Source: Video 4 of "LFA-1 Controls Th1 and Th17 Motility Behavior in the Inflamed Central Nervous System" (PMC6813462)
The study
The authors use two-photon microscopy in living, anaesthetised mice with experimental autoimmune encephalomyelitis (EAE, a model of multiple sclerosis) to film transferred Th1 and Th17 cells in the subarachnoid space of the lumbar spinal cord, and test the role of the integrin LFA-1.

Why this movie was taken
It is the "after" half of a before/after pair (movie 3 is before). MOG35-55-specific Th1 cells (blue, dye-labelled) from 2D2 TCR transgenic mice were injected into the tail vein of MOG-immunized C57BL/6 mice and imaged 48 h later at the disease peak (clinical score 4). Blocking anti-LFA-1 antibody was applied to the exposed cord for 30-60 min before this imaging. Vessels are red (intravenous Qdot 655). White lines are cell tracks. Single panel, 3D rendering of a z-stack in a gridded box; printed clock 0 to about 30 min, 36 frames (about 50 s each). Scale bar 50 µm.

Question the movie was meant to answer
How do Th1 cells move, near and away from vessels, when LFA-1 antibody is present?

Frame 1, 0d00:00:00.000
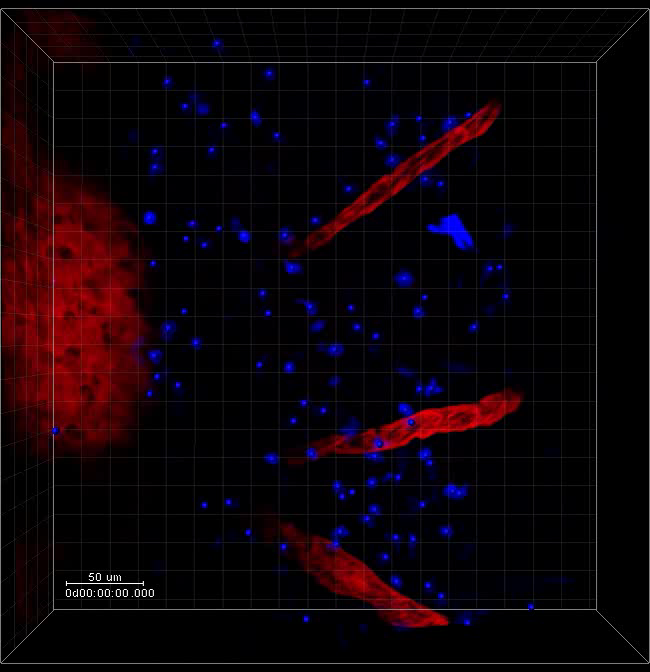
Dye-labelled, myelin-specific Th1 cells have already left the blood in large numbers and populate the subarachnoid space of the inflamed lumbar cord. Roughly a hundred lie scattered between the Qdot-filled vessels: three narrow ones and a much wider one at the side, probably a large draining vein. Only a few overlap or abut a vessel, and in this projection those could be inside the lumen, on the wall or simply above it.

In EAE, T cells arrest on inflamed leptomeningeal vessels, crawl and cross the wall, then patrol the meninges, where antigen-presenting cells can restimulate them. LFA-1 (αLβ2) binds ICAM-1 on endothelium and on stromal and myeloid cells, so it could provide grip both at vessels and in the space beyond. Extravasated cells may also move with little integrin adhesion, by actin-driven squeezing along matrix, so the effect of blockade is not a given.

Anti-LFA-1 has been on the cord for 30–60 min, so this is an already treated state. The cells are still present and dispersed, so the block has not emptied the space. Most appear as compact dots, some perhaps tracking markers, so shape says little about polarity. The one large irregular body could be a cell clump or a dye-laden phagocyte. Motility cannot be judged yet.

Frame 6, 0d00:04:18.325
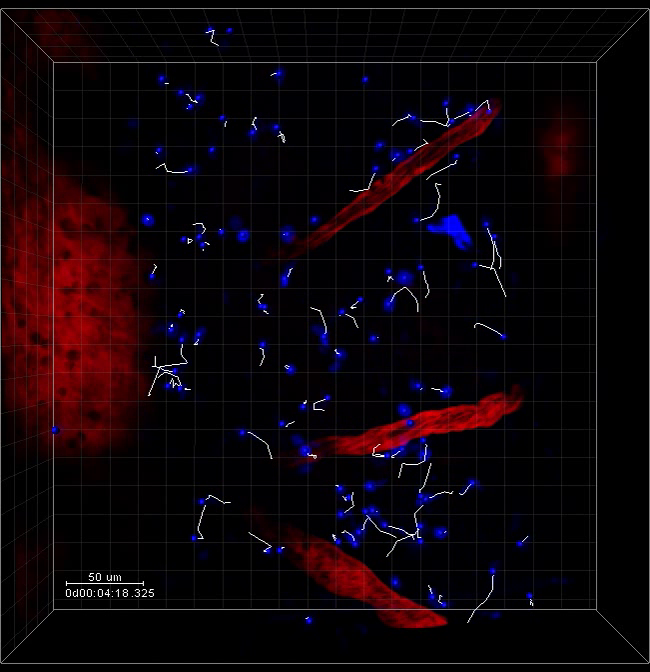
Many Th1 cells keep crawling with anti-LFA-1 on the cord, so blockade has not abolished motility. They are nevertheless sluggish: about six in ten shift less than 10 µm, roughly a cell length, in these four minutes, and mean speed is about 3.5 µm/min in projection. At this same site before the antibody only about a third moved so little, and mean speed began near 6 µm/min, as expected if LFA-1 gives many cells useful grip. Exposure time could also contribute. The fastest cells still cover roughly 30–40 µm, around 7–10 µm/min. Paths point in all directions, and near-stationary cells, including one overlying the middle vessel, sit among travelling ones, which argues against fluid flow or tissue drift carrying them.

Several cells beside the upper vessel run roughly parallel to it, while those between the two lower vessels turn repeatedly. Perivascular matrix may guide the former; the movers probably rely on actin-driven squeezing, other adhesion or incompletely blocked LFA-1. The slow, coiling cells could be weakly anchored, confined or engaged with antigen-presenting cells, which are unlabelled here. The large irregular body keeps its place and shape, unlike a migrating T cell.

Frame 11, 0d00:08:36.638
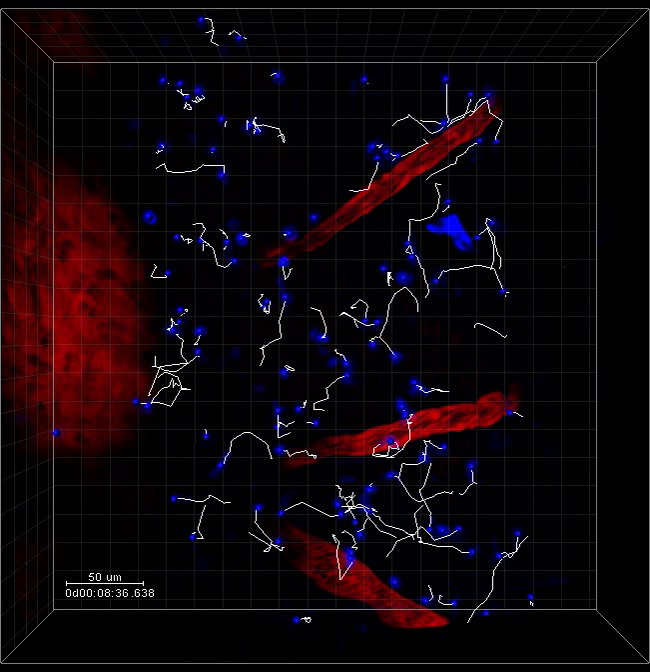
The Th1 cells keep patrolling, and the fastest still cover about 35–40 µm in these four minutes, so there is no visible further slowing since the last note. Individual behaviour looks changeable: a cell that looped near the wide vessel now heads away along a smoother path, while others, especially in the upper cluster, stay within a cell length or two. That fits alternating runs and pauses, perhaps from brief contacts with unlabelled antigen-presenting cells, better than two fixed populations.

At the middle vessel, one cell follows the margin and then crosses its width, while another over the lower vessel turns back sharply. Both are far too slow to be carried by blood. They probably crawl on the vessel's outer surface or in tissue above it, although luminal crawling cannot be excluded in projection. If they are outside, strong LFA-1 adhesion seems dispensable for this movement. One track ends without its cell, probably through exit from the imaged depth.

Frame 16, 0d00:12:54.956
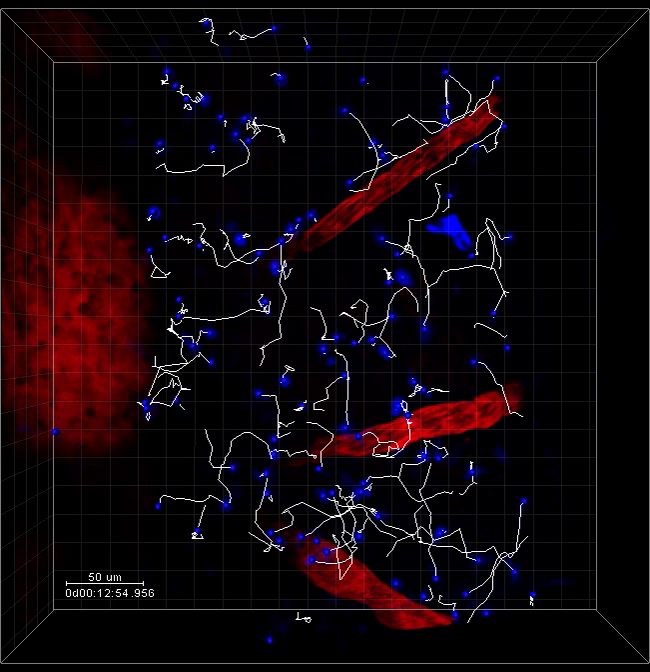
Th1 cells move freely between the vessels and the surrounding subarachnoid space despite anti-LFA-1. One runs almost straight, about 33 µm, to the upper margin of the middle vessel and slows there. Another travels a similar distance to the tapering end of the upper vessel. In the opposite direction, a cell crosses the far end of the middle vessel and keeps going, about 40 µm in all, and another heads away from the upper vessel. Vessel surroundings therefore neither trap these cells nor exclude them, and perivascular guidance, if present, is loose.

The cell that looped over the middle vessel now creeps about 20 µm along it, more slowly than the free runners, perhaps through residual LFA-1 or another adhesion. VLA-4 is a weaker candidate, because blocking α4 integrins left Th1 speed in this space unchanged in other EAE mice (PMC10151683). Several cells now overlie the lower vessel, but projection cannot show whether they contact it. Cells in the upper cluster remain confined beside active runners, so local contacts or individual cell state probably decide which cells stop.

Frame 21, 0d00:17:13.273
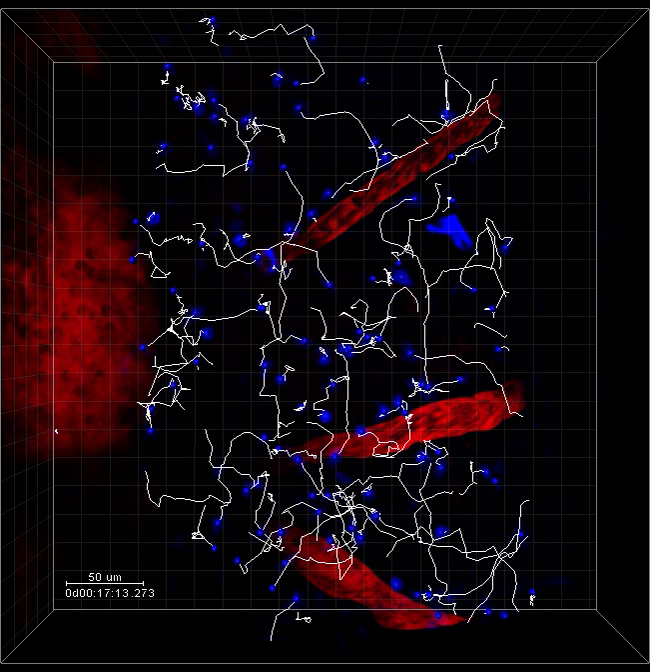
Many Th1 cells' associations with the vessels are brief. The cell that had reached the upper margin of the middle vessel crosses to the opposite margin within two or three minutes, then nearly stops there. Of the small group overlying the lower vessel, at least two move off its near side. From the tapering end of the upper vessel, two cells depart in opposite directions, ending about 35–40 µm away at roughly 10 µm/min along their paths. Crossing slowly and leaving sideways favours crawling outside the lumen, though projection still cannot prove it. Not all contacts are brief: a few cells along the upper margin of the middle vessel scarcely move.

Away from vessels, one cell runs about 38 µm almost straight and joins others beside the middle vessel, and another goes about 30 µm to the edge of the wide vessel, so traffic runs both ways and speed has not declined. Probably the cells sample perivascular sites without strong LFA-1 anchorage, but untreated cells might do the same. In the upper cluster several cells still coil in place, so local confinement persists, perhaps through antigen-presenting cell contacts that survive LFA-1 blockade.

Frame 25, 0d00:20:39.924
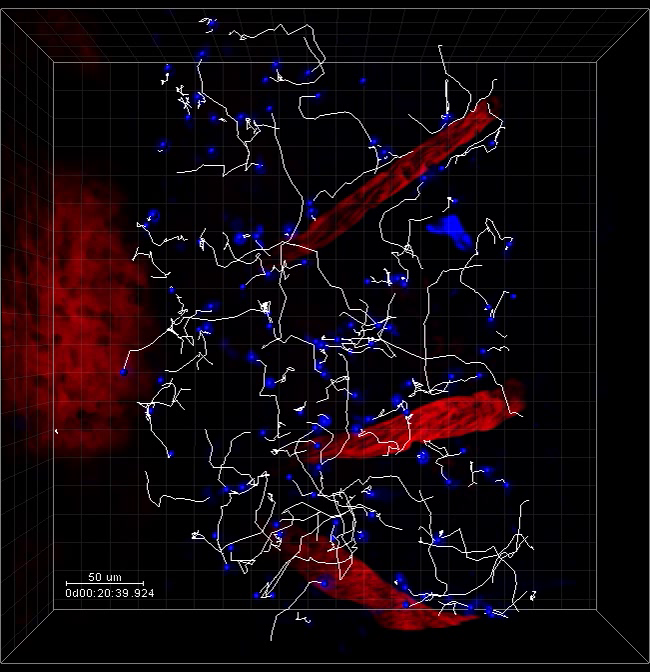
With LFA-1 blocked, Th1 cells still switch between runs and pauses. The two cells that left the tapering end of the upper vessel keep going in opposite directions, each covering another 40 µm or so, about 11–12 µm/min; one of them joins the cluster above the middle vessel. At the upper cluster, a cell that had only just arrived runs straight on past the coiling cells and out the other side, about 30 µm, without stopping. The cells beside it stay put, so whatever holds them acts on individual cells and is not a barrier or a sticky patch that stops every passer. Contacts with unlabelled antigen-presenting cells could do this.

Vessel approach also continues. One cell lingers beside the wide vessel, hops about 15 µm onto its margin and pauses; another creeps about 20 µm onto the lower vessel. Several cells along the upper margin of the middle vessel still barely move. They may be held by residual LFA-1, other adhesion or perivascular antigen presentation; projection cannot show whether they touch the wall.

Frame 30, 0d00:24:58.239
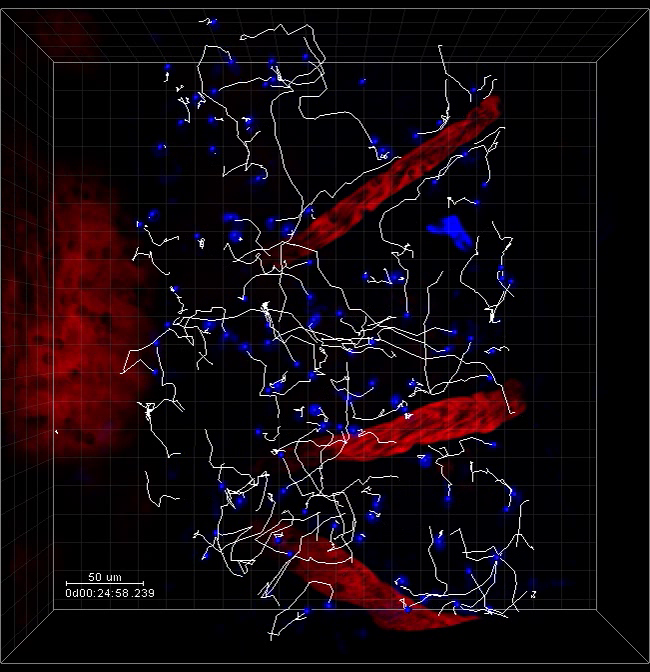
Th1 cells' vessel visits remain reversible with LFA-1 blocked. The cell that hopped onto the margin of the wide vessel pauses there for about two minutes, then turns back roughly 20 µm into the subarachnoid space, so that approach was a probe, with no sign of lasting capture or entry. Beside the upper vessel, one cell follows the margin for about 20 µm, while another leaves its far end and travels roughly 25 µm away.

Between the upper and middle vessels, two neighbouring cells run 40–50 µm the same way along nearly parallel paths, about 10–12 µm/min. A cell that came from the far end of the middle vessel crossed this region in the opposite direction some minutes earlier, and others close by now move crosswise or hardly at all, so drift is unlikely. A shared matrix strand or stromal surface, unlabelled here, may channel them both ways. Such guidance would need only weak or LFA-1-independent grip. Parts of the upper cluster still jitter in place, so the local confinement persists, and speed shows no clear loss over 25 minutes.

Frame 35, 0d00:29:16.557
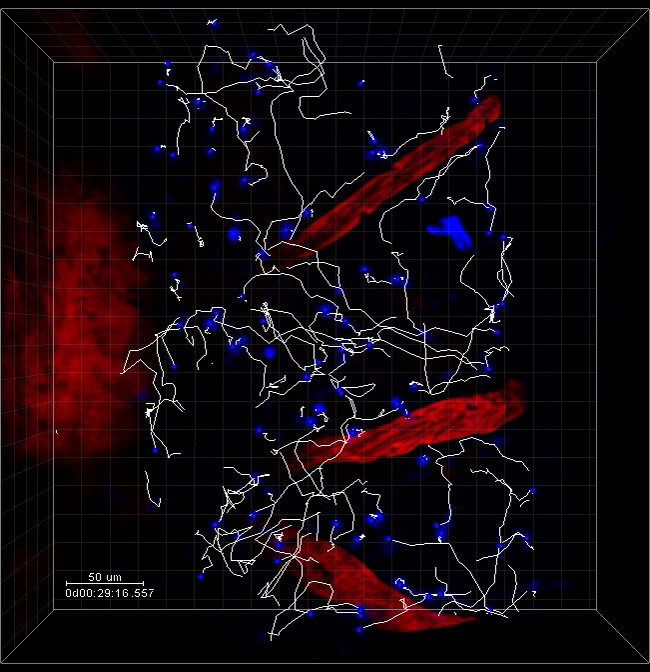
Nearly half an hour into the recording with anti-LFA-1 present, Th1 cells still patrol at their pace from the start of this recording. The longest run, between the middle and lower vessels, covers about 55 µm at roughly 13 µm/min and bends past a stationary neighbour without stopping. At the upper cluster, another cell runs about 35 µm straight through, again ignoring the held cells. One cell that had jittered there for many minutes is now moving off, about 22 µm in this interval, so at least one hold has ended.

Vessel contact stays loose. At the lower vessel, one cell crosses in projection and comes off its near side, covering about 33 µm, while another moves roughly 20 µm the opposite way. Beside the wide vessel, a cell, probably the earlier prober, travels about 50 µm alongside it without lasting arrest. Yet cells along the upper margin of the middle vessel hardly move, so a minority of the perivascular cells remain held, perhaps by residual LFA-1, other adhesion or antigen presentation.

Fast crawling therefore tolerates this treatment. Long runs are rarer than at this site before the antibody, though, which suggests that LFA-1 helps many cells keep moving; incomplete blockade could explain the remaining runners.

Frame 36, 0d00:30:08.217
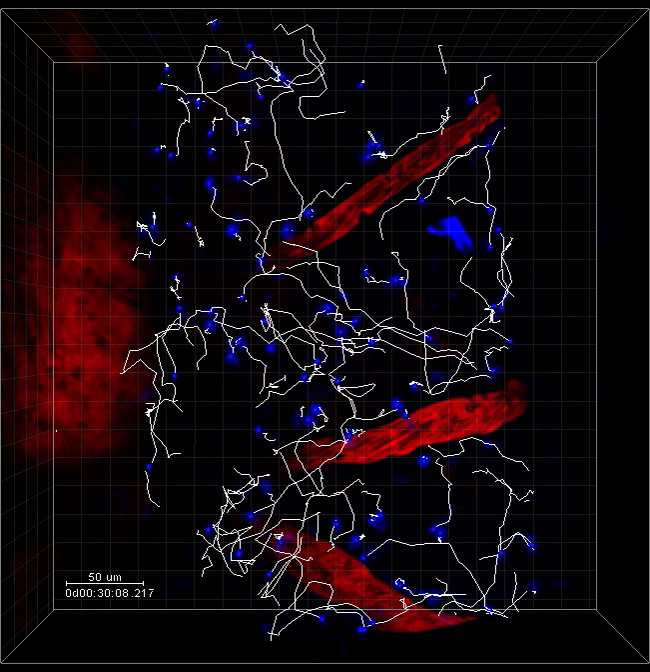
In this last 50 seconds, Th1 cells are still crawling with LFA-1 blocked. The cell running alongside the wide vessel advances about 11 µm in the same direction, and a cell nearby turns away from its previous path and moves about 10 µm. These steps equal roughly 12–13 µm/min, but one interval is too short to call that an acceleration. The first cell arrives where another, coming the opposite way, was last seen about 14 minutes earlier. Both may be following the same unlabelled matrix or stromal surface in opposite directions, although two paths meeting could be chance.

The long-distance runner between the middle and lower vessels steps about 20 µm toward the lower vessel, while two others shift about 8–12 µm along that vessel's near side. Cells along the upper margin of the middle vessel remain almost fixed, as do many in the open space.

This mixture of runs and holds fits protrusion and contraction that can work with little LFA-1, with local contacts setting the pauses. LFA-1 seems to shift the balance between the two: more cells sit still here than at the same site before the antibody.

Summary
Th1 cells patrol the inflamed leptomeninges as individual crawlers, and they went on doing so with anti-LFA-1 on the cord, but sluggishly. At 0 min roughly a hundred already lay dispersed among the vessels. Throughout, about six in ten moved less than 10 µm in any four minutes, while a few ran 30–55 µm at 7–13 µm/min in all directions, so flow or drift does not explain their motion. Mean speed stayed at 3.5–4 µm/min in projection. Cells reached and left vessels at 13–17 min and crossed the narrow ones in projection. Between 21 and 25 min one hopped onto the wide vessel's margin, paused and turned back. Runners passed straight through the confined upper cluster at about 18–21 and 25–29 min, whereas only one cell clearly left it after a long hold. Actin-driven squeezing with weak adhesion probably powers the runs. Residual LFA-1, other adhesion or antigen presentation may cause the holds, but none of these was labelled. VLA-4 is less likely, because α4 blockade did not change Th1 speed in this space (PMC10151683).

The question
With anti-LFA-1 present, many Th1 cells still crawl away from vessels, in runs of 30–55 µm mixed with pauses and local coiling (8:36, 17:13, 24:58, 29:16). Near vessels they follow margins, cross in projection and leave again (12:54–29:16), while a minority stay almost fixed beside the middle vessel. LFA-1 blockade therefore does not abolish motility. Movie 3 shows the same vessels before the antibody and points to real slowing: mean speed over its first 17 minutes was about 5.7 µm/min against 3.7 after, barely moving cells rose from about a third to six in ten, and runs above 30 µm in four minutes fell from about 16% to 5%. Cells near and far from vessels slowed alike, so this pair shows no selective loss at vessels. The cause is less certain. Cells in movie 3 were already slowing before the antibody, and this pair has no control antibody to separate LFA-1 from exposure time. Projection hides depth and the side of the vessel wall, and completeness of blockade is not shown.

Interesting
1. Two neighbouring Th1 cells took nearly parallel paths between the upper and middle vessels (about 25 min), where another had earlier gone the opposite way, and beside the wide vessel a cell met the end of an oppositely directed path (30 min). Two-way use suggests guidance by matrix or stromal strands without a directional cue. Moderately sure of the paths, unsure of the cause. Test: image collagen second harmonic or fibroblast reporters and compare path overlap with randomized tracks.

2. Runners pass held cells at close range without stopping. Holding therefore looks specific to individual cells, perhaps through antigen contacts that survive blockade; leptomeningeal macrophages are known to present antigen to such cells (PMC5387098). Fairly sure of the pattern, unsure of the cause. Test: label antigen-presenting cells, image T-cell calcium, and block MHC II.

3. Th1 cells cross the narrow vessels in projection, but here their paths mostly stop at or skirt the wide vessel's margin. Before the antibody a few cells crawled farther over that margin, so it is not a strict barrier. LFA-1 may help cells onto it, or depth and blood may hide cells; the numbers are small. Moderately sure of the pattern, unsure of the cause. Test: depth-resolved tracking with wall and meningeal-layer labels, using a control antibody.

